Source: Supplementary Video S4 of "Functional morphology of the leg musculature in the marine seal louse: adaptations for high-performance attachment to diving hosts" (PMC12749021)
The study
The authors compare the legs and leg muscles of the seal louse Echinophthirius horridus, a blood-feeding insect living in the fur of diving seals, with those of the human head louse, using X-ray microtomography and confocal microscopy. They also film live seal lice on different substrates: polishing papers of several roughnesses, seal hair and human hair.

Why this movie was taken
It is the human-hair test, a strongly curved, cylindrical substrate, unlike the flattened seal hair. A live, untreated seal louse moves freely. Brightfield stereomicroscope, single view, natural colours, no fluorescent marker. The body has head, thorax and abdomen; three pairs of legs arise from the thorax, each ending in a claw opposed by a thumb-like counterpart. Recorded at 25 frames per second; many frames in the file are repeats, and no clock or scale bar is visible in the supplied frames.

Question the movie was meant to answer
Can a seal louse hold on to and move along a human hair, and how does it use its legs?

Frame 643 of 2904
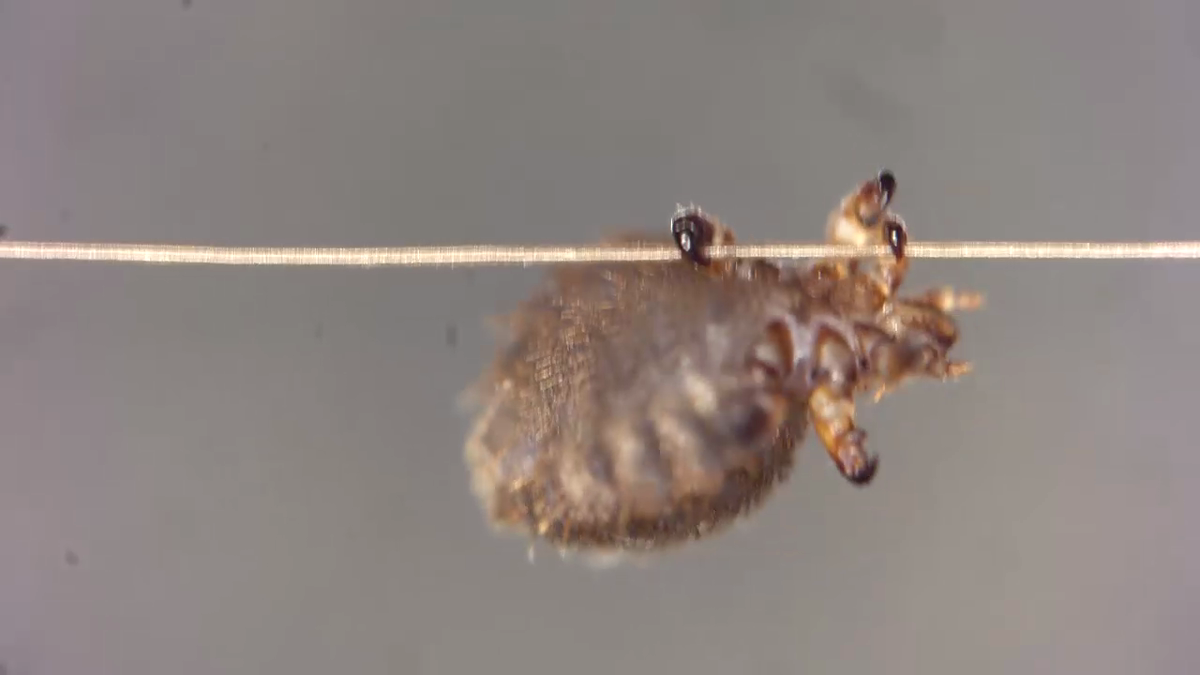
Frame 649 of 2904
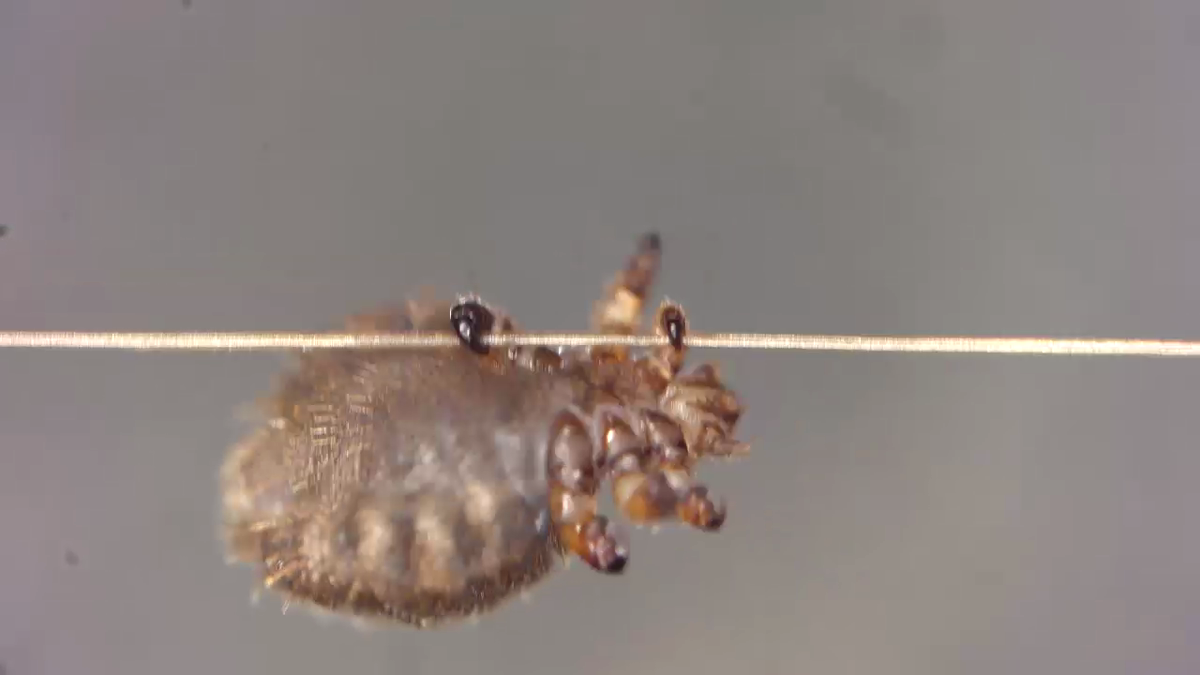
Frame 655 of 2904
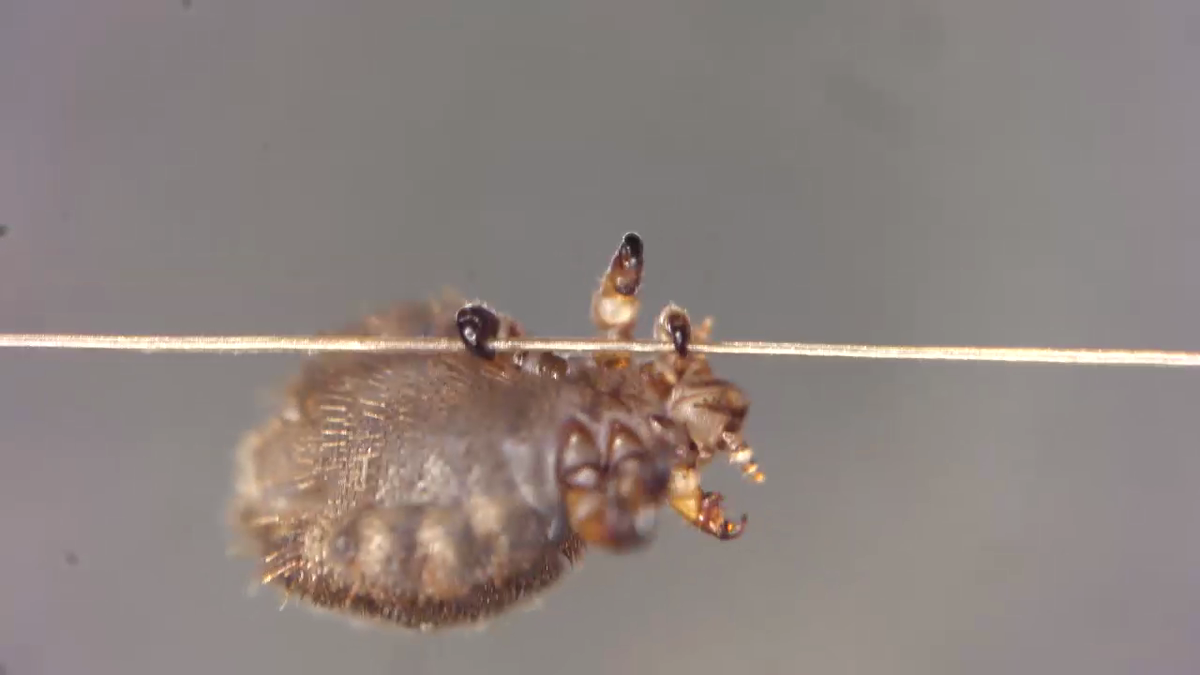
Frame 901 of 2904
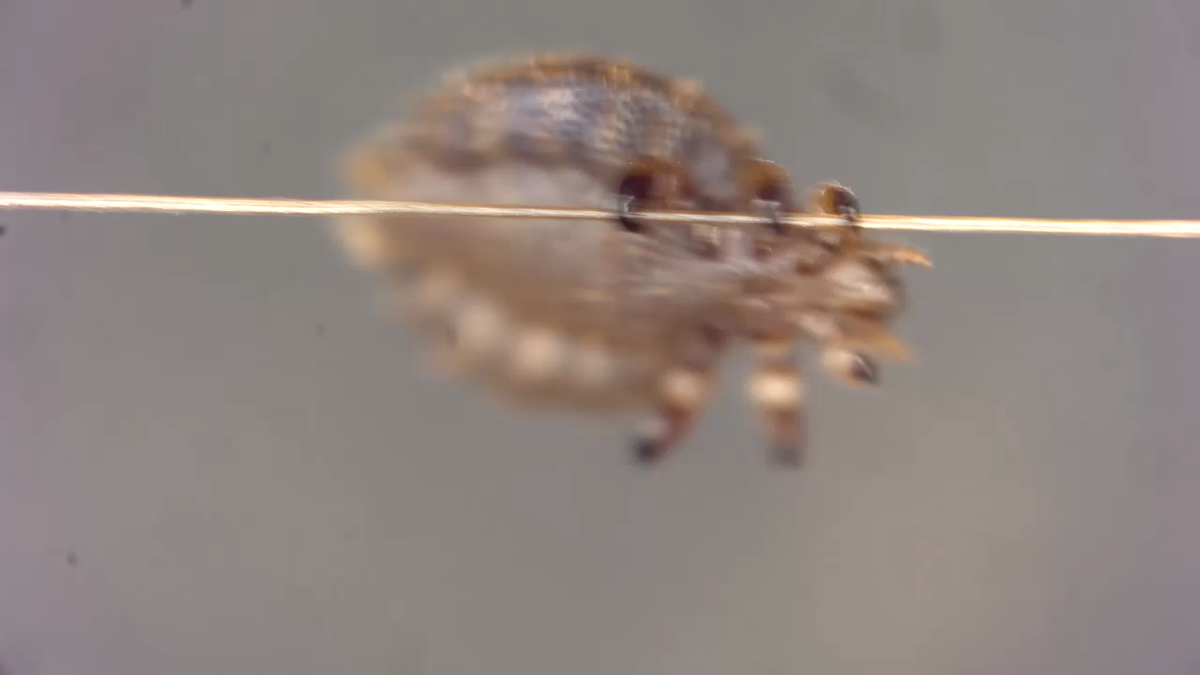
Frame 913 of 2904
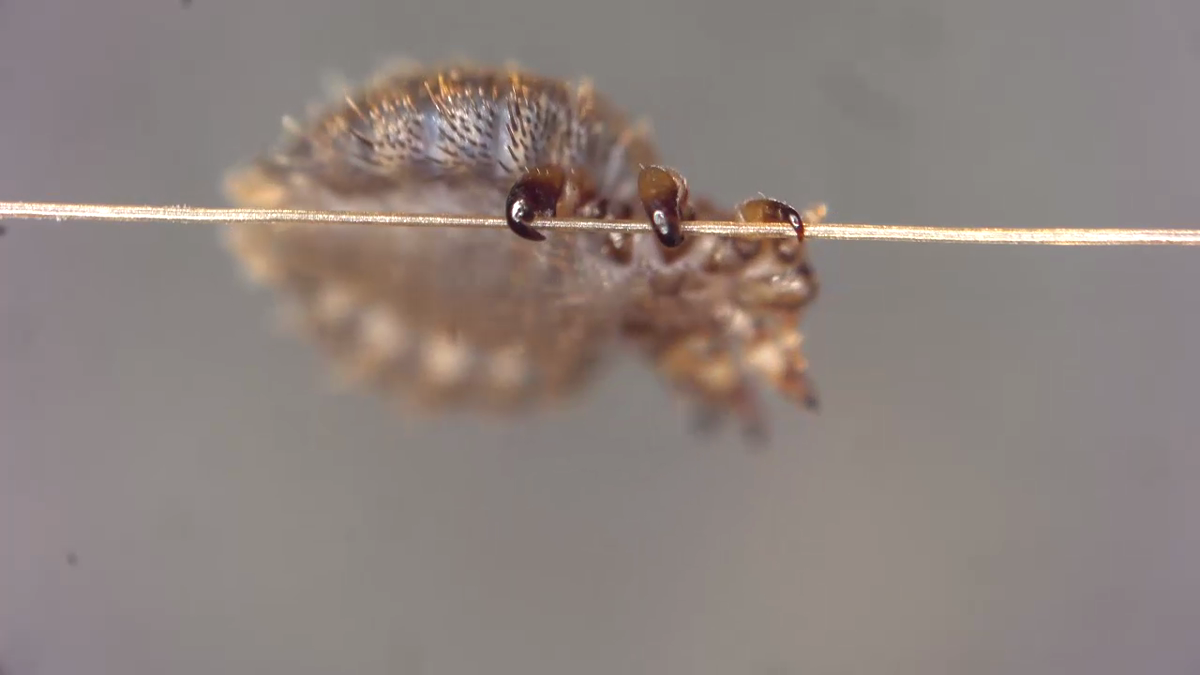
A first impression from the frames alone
Hind clamp releases only when both forward claws are hooked, then locks for over a minute when they are not. Seen: in the sampled walking steps (746 to 829, 911 to 919) the hind claw moves only while the middle and foreclaws both cross the hair. After both forward claws lift near frame 1160, it keeps its place through frame 2899 while the body swings and three or more legs search. During the turn (469 to 580), the original claws also leave only after the opposite hind claw is placed. Inference: a 'never open the last clamp' rule may be at work, in which load or missing neighbour contact blocks release. This could also explain the stall: without two forward grips the anchor cannot be freed, so walking cannot restart. A purely mechanical version is possible, with body load wedging the thin hair into a stiff hook. Established: in other walking insects, load on a leg delays its lift-off. Few release events are available, and frame 1077 shows both forward claws hooked without a hind release following, so the rule would be necessary rather than sufficient.

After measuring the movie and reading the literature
Louse's hind clamp follows ordinary one-leg-at-a-time walking
One seal louse on a human hair moved its claws one at a time and then kept one hind claw fixed for about 79 seconds of film, but that claw had already stayed shut for about 7 seconds while the two claws in front were mostly holding the hair, so missing front grips do not explain why it stopped.

A seal louse hanging from one human hair holds it with the claws of one side and waves the other three legs in the air. The first reader proposed that its hind clamp opens only when both claws ahead are hooked, and that missing forward grips then locked it for over a minute. The tests that could show a cause, such as load recording or offering a second fibre, cannot be run on this film, so the cause of the stop stays open. What can be tested is timing, in one louse.

Six of seven hind releases do occur with both forward claws on the hair, one in a blurred stretch and one just as the foreclaw lands. But 9 of 11 middle releases and 7 of 7 clear foreclaw releases also have the other two claws on the hair. One leg swings at a time, usually hind, then middle, then fore, which is the familiar back-to-front wave of walking insects. Both forward claws are hooked in 32 of 44 usable walking frames, so six coincidences would arise by chance in about 13% of cases. This leaves room for a weak dependence but gives little evidence of one. Seal hair shows the same order in one near-side cycle.

The seventh release breaks the strict rule. During the turn, the original hind claw leaves at 516-521 while only the opposite hind claw grips. It is one event, in a turn.

The long hold is real. The hind claw lands near 921 and makes no further step in about 79 s of film. But it starts too early for the proposed cause: in 926-1106 both forward claws are hooked in 31 of 36 scored frames and four forward steps are made, while the hind claw makes none, against 4-6 expected at the walking rate. Two forward grips are therefore not sufficient, as the first reader suspected. The forward grips are given up only between about 1108 and 1161, so their loss did not start the stop. It may still help to prolong it.

Never opening the last closed claw fits every scored release, but a louse that broke that rule would have fallen out of view. A passive jam is unlikely: hind claws opened seven times, and the authors argue against passive locking. Fatigue or lamp heat may contribute.

The source paper reports one-sided walking and turning, but not release timing or the long hold. What remains new is a small count from one animal: an ordinary gait followed by a long pause.

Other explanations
1. Gate requiring two same-side forward grips (about 5%; about 15% if limited to straight one-sided walking). For: six of seven releases. Against: the 516-521 release; agreement expected by chance 13-20%. As cause of the stop: against, the hold starts about 185 frames before the forward grips go.
2. 'Never open the last clamp' as a control rule (about 20%). For: in 7 of 7 hind and 11 of 11 middle releases at least one other claw stays on the hair. Against as evidence: a louse that broke it would drop out of the film, so this clip cannot test it.
3. Passive wedging of hair in the hook (about 10%). For: claw stays while body swings. Against: hind claws opened seven times in the same animal; at the start of the hold load was shared by three claws; the source paper argues against passive locking because most dead lice detach.
4. Fatigue, drying or lamp heat as contributor (about 25%). For: frame-to-frame change falls over the movie. Against: legs still search late on. Refocusing and posture also alter that measure. Not testable.
5. Editing or stage artefact (about 3% for the hold). Stage moves are real; hair texture registers within about 1.5 px over 1016-1436, but poorly after refocusing.
The rivals overlap and do not sum to one.

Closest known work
Nearest overall: PMC12749021 (opened), the source of this movie: reports one-sided walking and turning. Left as new is only a count of claw releases and the timing of one long hold in one louse.
Nearest for mechanism: PMC5740276 (opened): stick insects step back to front; a leg's lift-off is suppressed while the leg behind it swings and promoted when that leg lands, plausibly by load transfer. Same: order of steps. Differs: forces measured, six legs on ground, and the coupling runs from rear leg to the leg in front, so it does not predict a hind leg gated by forward claws.
PMC5328780 (opened): model of three same-side legs; tetrapod pattern lifts hind, middle, front in turn. Same: order. Differs: a model of ground walking.
PMC10770372 (opened): strong but releasable clamping by seal lice; passages read contain no stepping analysis.
PMC9529259, PMC8093632, PMC7283283: not opened, abstracts only.

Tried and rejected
Hair-texture drift correction worked at about 1016-1436 and 2216-2276 (correlation about 0.8-0.96) but fell to about 0.4-0.65 after refocusing, with left and right ends disagreeing by several px, so small creep of the hind claw cannot be excluded. The automatic count of dark crossings also counts head and leg parts in front of the hair and was used only as a guide. The first base rate and hazard included hind-swing frames and overlapping frames 921-946; the corrected versions in a check replace them (18% became 13%; P 0.012 became 0.002-0.010). Full frame rate scoring was impossible with every 5th frame. Searches 24, 32 and 33 found no other study of louse stepping on a fibre; the search covers titles and abstracts of open papers only.

